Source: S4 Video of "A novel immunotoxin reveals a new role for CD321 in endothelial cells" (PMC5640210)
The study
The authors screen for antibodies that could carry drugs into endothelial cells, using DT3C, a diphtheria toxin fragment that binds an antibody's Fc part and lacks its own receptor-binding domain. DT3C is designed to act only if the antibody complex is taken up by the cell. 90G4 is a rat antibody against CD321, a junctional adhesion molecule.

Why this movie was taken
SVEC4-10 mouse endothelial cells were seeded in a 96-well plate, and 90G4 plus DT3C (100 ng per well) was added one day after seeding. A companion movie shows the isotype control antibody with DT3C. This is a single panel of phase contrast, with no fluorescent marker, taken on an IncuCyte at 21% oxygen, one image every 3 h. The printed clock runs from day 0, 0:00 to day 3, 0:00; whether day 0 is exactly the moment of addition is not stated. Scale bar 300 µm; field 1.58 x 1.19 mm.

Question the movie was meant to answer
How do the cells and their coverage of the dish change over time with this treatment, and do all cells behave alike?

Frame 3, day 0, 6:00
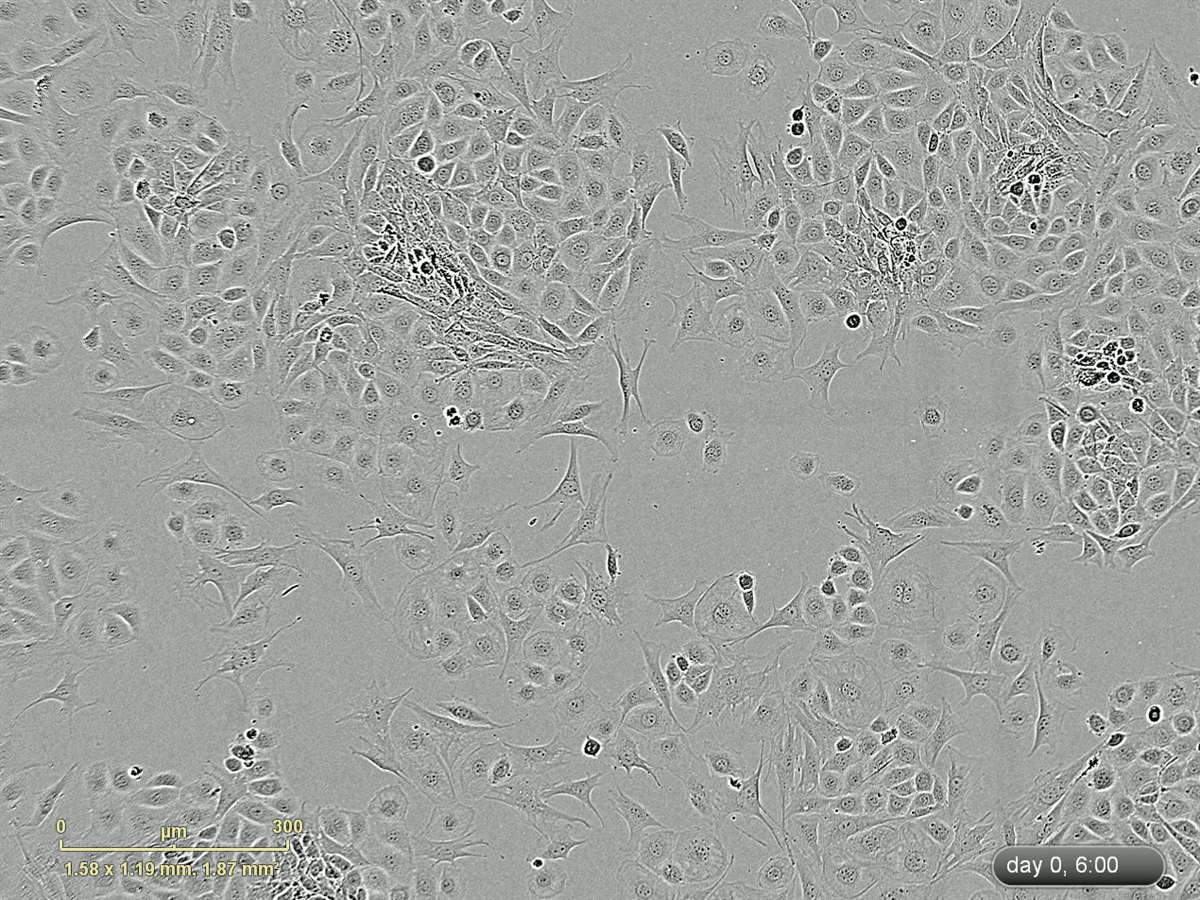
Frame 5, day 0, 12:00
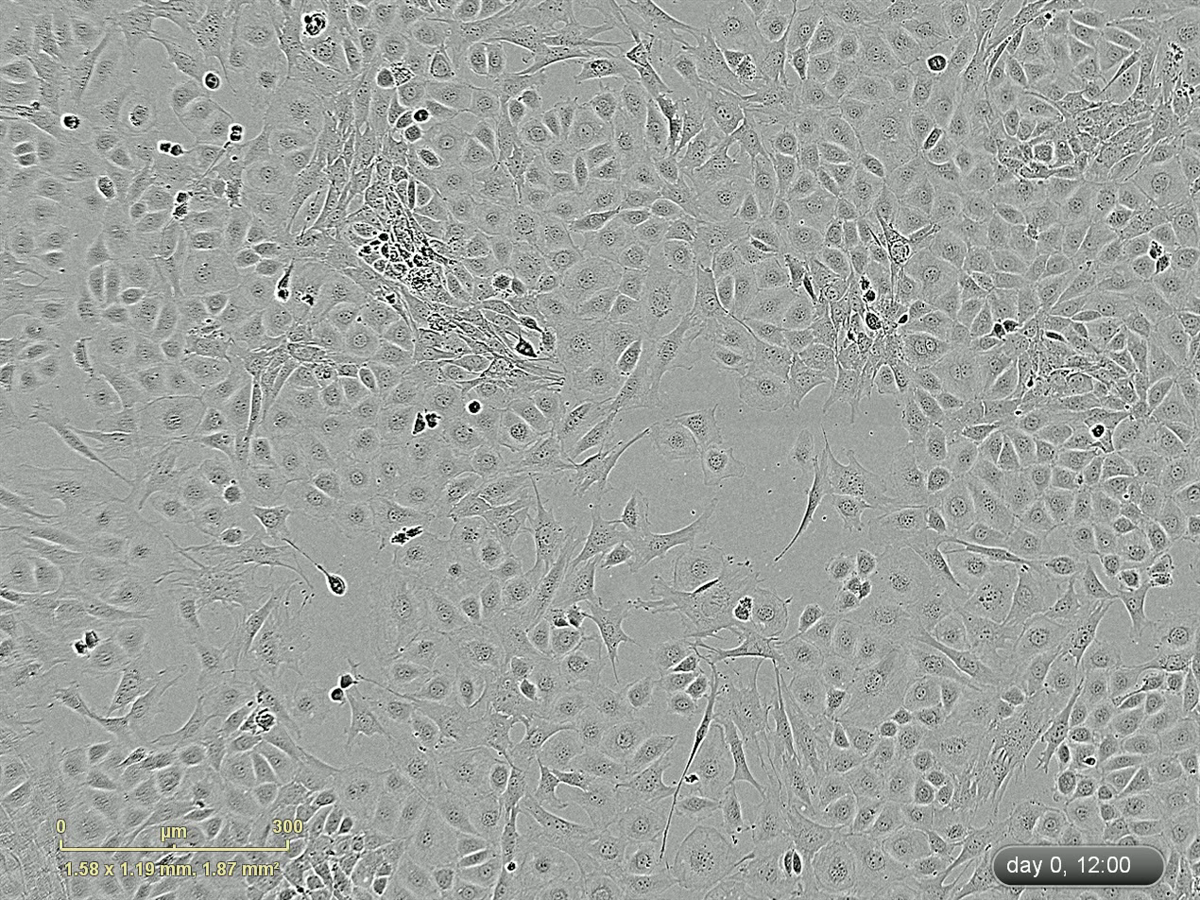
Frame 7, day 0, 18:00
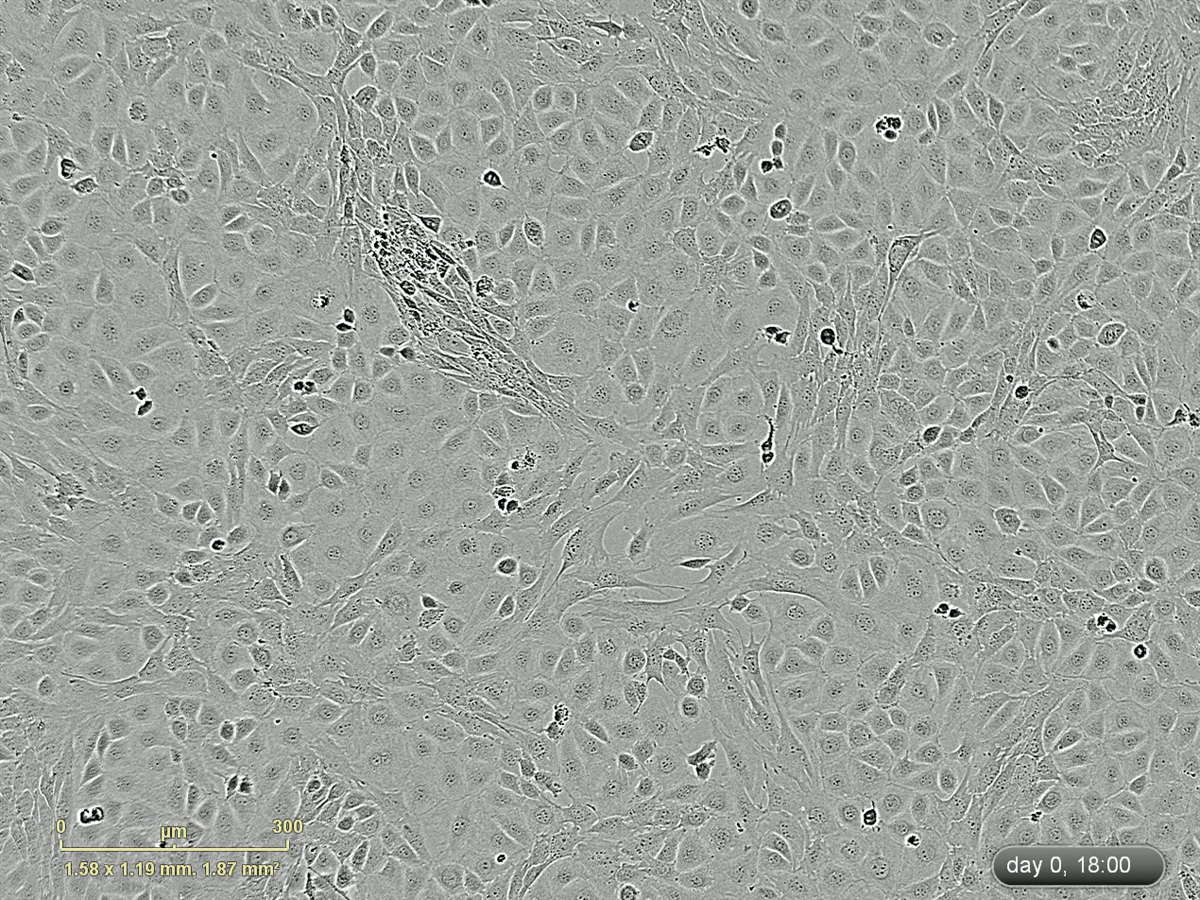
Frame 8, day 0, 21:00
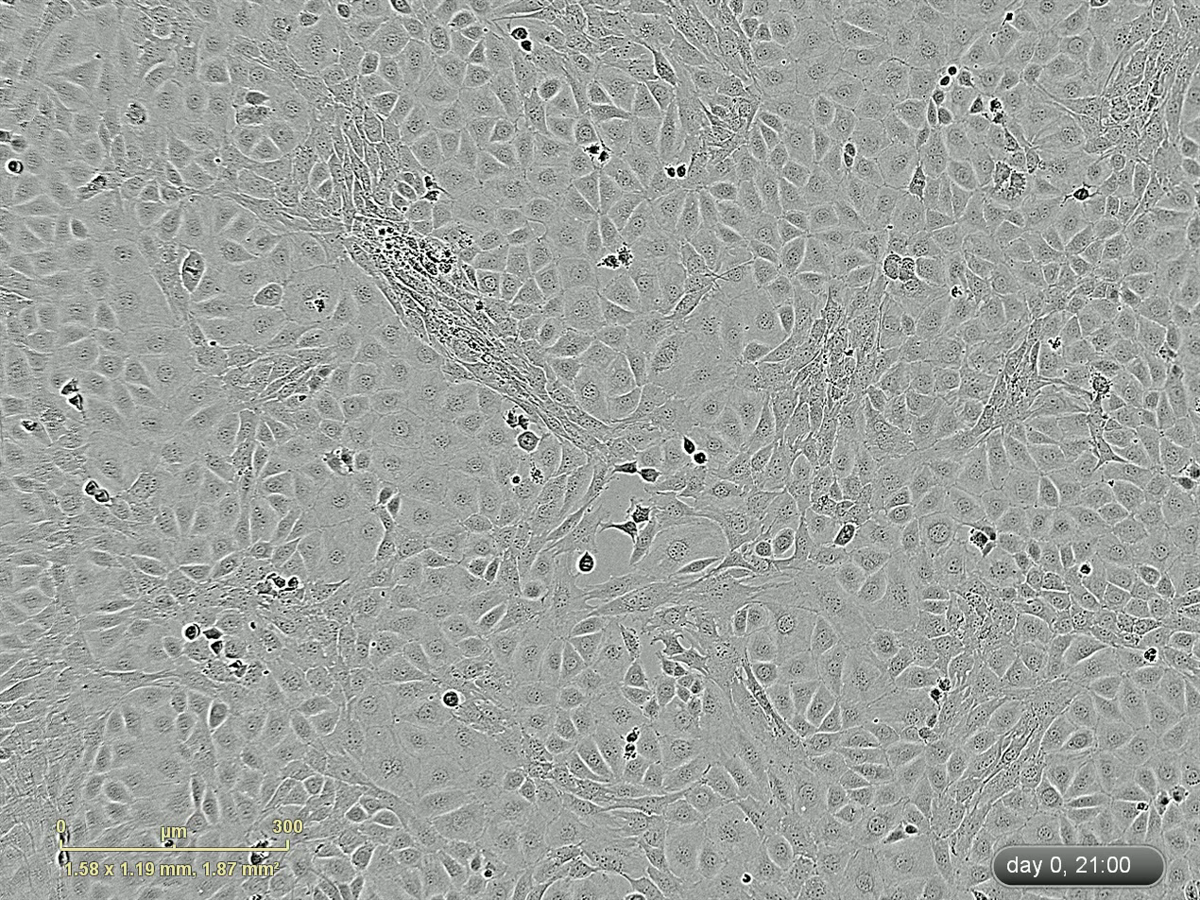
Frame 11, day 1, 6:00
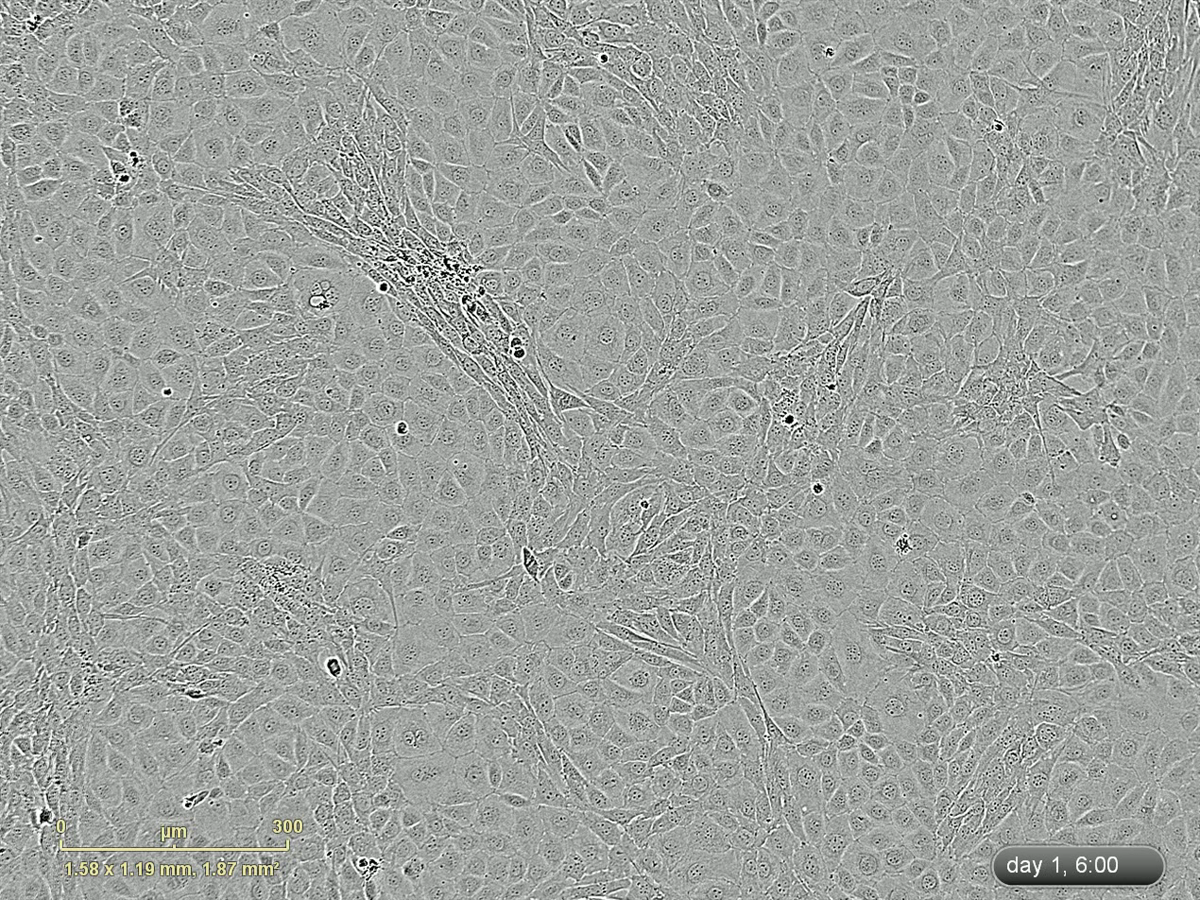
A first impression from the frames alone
Field-wide death begins only after the monolayer closes, despite the long preceding growth. Seen: islands spread and merge through day 0, the sheet is closed by day 1, 6:00, and remnants rise from day 1, 12:00-15:00, soon after confluence. Established: translation block kills with a delay. Inference: the delay may be pure protein run-down, or killing may be gated by density, for example if junction assembly clusters CD321, changes its turnover or endocytosis, or changes dependence on short-lived survival proteins. One movie cannot separate elapsed time from confluence.

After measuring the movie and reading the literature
Death follows dosing time, not sheet closure
The endothelial sheet does close before it dies, but the toxin was probably added about a day into the recording, and in the one movie where sparse cells got the same toxin they died without ever forming a sheet, so a closed sheet is not needed for death.

What cannot be settled comes first. The paper never gives the dosing time on the movie's clock, no movie varies density at a fixed dosing time, and S2's start relative to seeding is unknown. Uptake and translation were not measured.

The sequence described is real. SVEC4-10 islands spread until the dish is covered: 42% at the first frame, 97% at 12 h and 100% by 15 h, earlier than the reader put it. Compact bodies are lowest at 30 h (22), then reach 44 at 36 h, 148 at 42 h and 366 at 48 h. The isotype well S3, equally closed, stays at 46-69 from 36 to 57 h. Closure alone does not bring early mass death in 2 of 2 isotype movies.

The proposed meaning is not supported. It treats the first day as growth under toxin. Figure 3F labels its panels 24+0, +17 and +28 h, and the 24+0 panel is already a nearly closed sheet. In Figure 3E treated and control curves overlap until about 24-27 h, and image contrast of the two wells parts at 26-30 h. The simplest reading, inferred, is dosing near clock 24 h, after closure, and a lag of 12-18 h, compatible with a toxin that blocks translation. Figure 3D can be read as imaging from addition; I leave about 10% for that.

Two tests bear on a density gate. In the 1 of 1 movie where the same complex was given with the cells (S2), the area of spread cells falls from 23% to 15% of the field in 18 h without a closed sheet, while in its isotype partner it rises from 46% to 74% in 12 h. A closed sheet is not required. Against this, S2's count of compact bodies is flat. Within S4, 24 of 24 tiles closed at 2.4-15 h and began to die at 39-48 h; slope -0.14, interval -0.38 to 0.11. Across 27 settings the slope stayed between -0.42 and +0.06, where a fixed delay after local closure predicts +1. Tiles are not independent and all closed before the inferred dose, so this excludes only a local, fixed-delay gate. A weak uncorrected trend has emptier areas dying slightly earlier, the opposite sign.

The source paper plots the rise and fall and both schedules, and says migratory cells die rather than sheets. A VEGF121-diphtheria conjugate likewise lost effect as endothelium became quiescent. Whether crowding lengthens the lag stays open. I score this low: a true sequence, most simply explained by the dosing schedule.

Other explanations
(a) A closed sheet is required for killing: about 2%; S2 is against it (1 of 1), and isotype movies show closure is not sufficient (2 of 2). (b) Addition at clock 0 with about 36 h lag: about 10%; allowed by one reading of Fig 3D, but Fig 3F labels, overlapping curves to 24 h and prompt loss in S2 oppose it. (c) Density changes speed or proportion without gating: about 25% true in some degree, compatible with the best explanation (overlapping, so percentages do not sum). For it: most slopes slightly negative, and tiles with lower early coverage started slightly earlier (24 tiles, rho 0.42, p 0.042 uncorrected; 96 finer tiles rho 0.20, p 0.059 for frame-3 coverage and 0.25, p 0.016 for frame-1 coverage, but 0.02-0.07 with the other onset rule). If real, the sign is opposite to the reader's gate. (d) Crowding or medium exhaustion: under 3%; isotype S3 is as closed and shows no matching rise, though late debris there shows crowding adds some. (e) Artefact: under 1%.

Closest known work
PMC5640210 (source, opened) already plots the growth, plateau and fall and the sparse-dosing case; left over here are only the measured lag, the tile test and the S2 area loss, which are refinements. PMC2363558 (opened by passages): VEGF121-DT385 on HUVEC at days 1-4 after seeding; inhibition falls from 95% to none in quiescent cultures: the nearest density/age test of a diphtheria conjugate in endothelium, opposite in sign to the reader's gate; different ligand and readout. PMC2864767 (opened by passages): receptorless DT385 inhibits protein synthesis within 24 h in U87 and spares confluent primary fibroblasts; no antibody, different cells. PMC2592546 (opened by passages): DT-GMCSF, XIAP at 12 h, viability at 48 h; no imaging. PMC7602748 (opened by passages): DT3C screen review citing 90G4; no density timing found. PMC5802730: abstract opening only. Searches: checks.

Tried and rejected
First coverage mask (SD above 5) saturated at 0.98 on sparse frame 1 and was discarded; rebuilt after calibration on empty background; even this one overstates S2 (0.45-0.56) and misses late holes in S4, so a tighter mask with remnants removed was run. Compact-body count in S2 is flat and does not show death on its own. Matching Fig 3F to movie fields failed. No plate-handling jump marking dosing was found; motion makes registration weak. Slowing of the sheet in frames 11-14 (correlation 0.10-0.13 against about 0.08) is too weak to claim; local tile tracking failed.

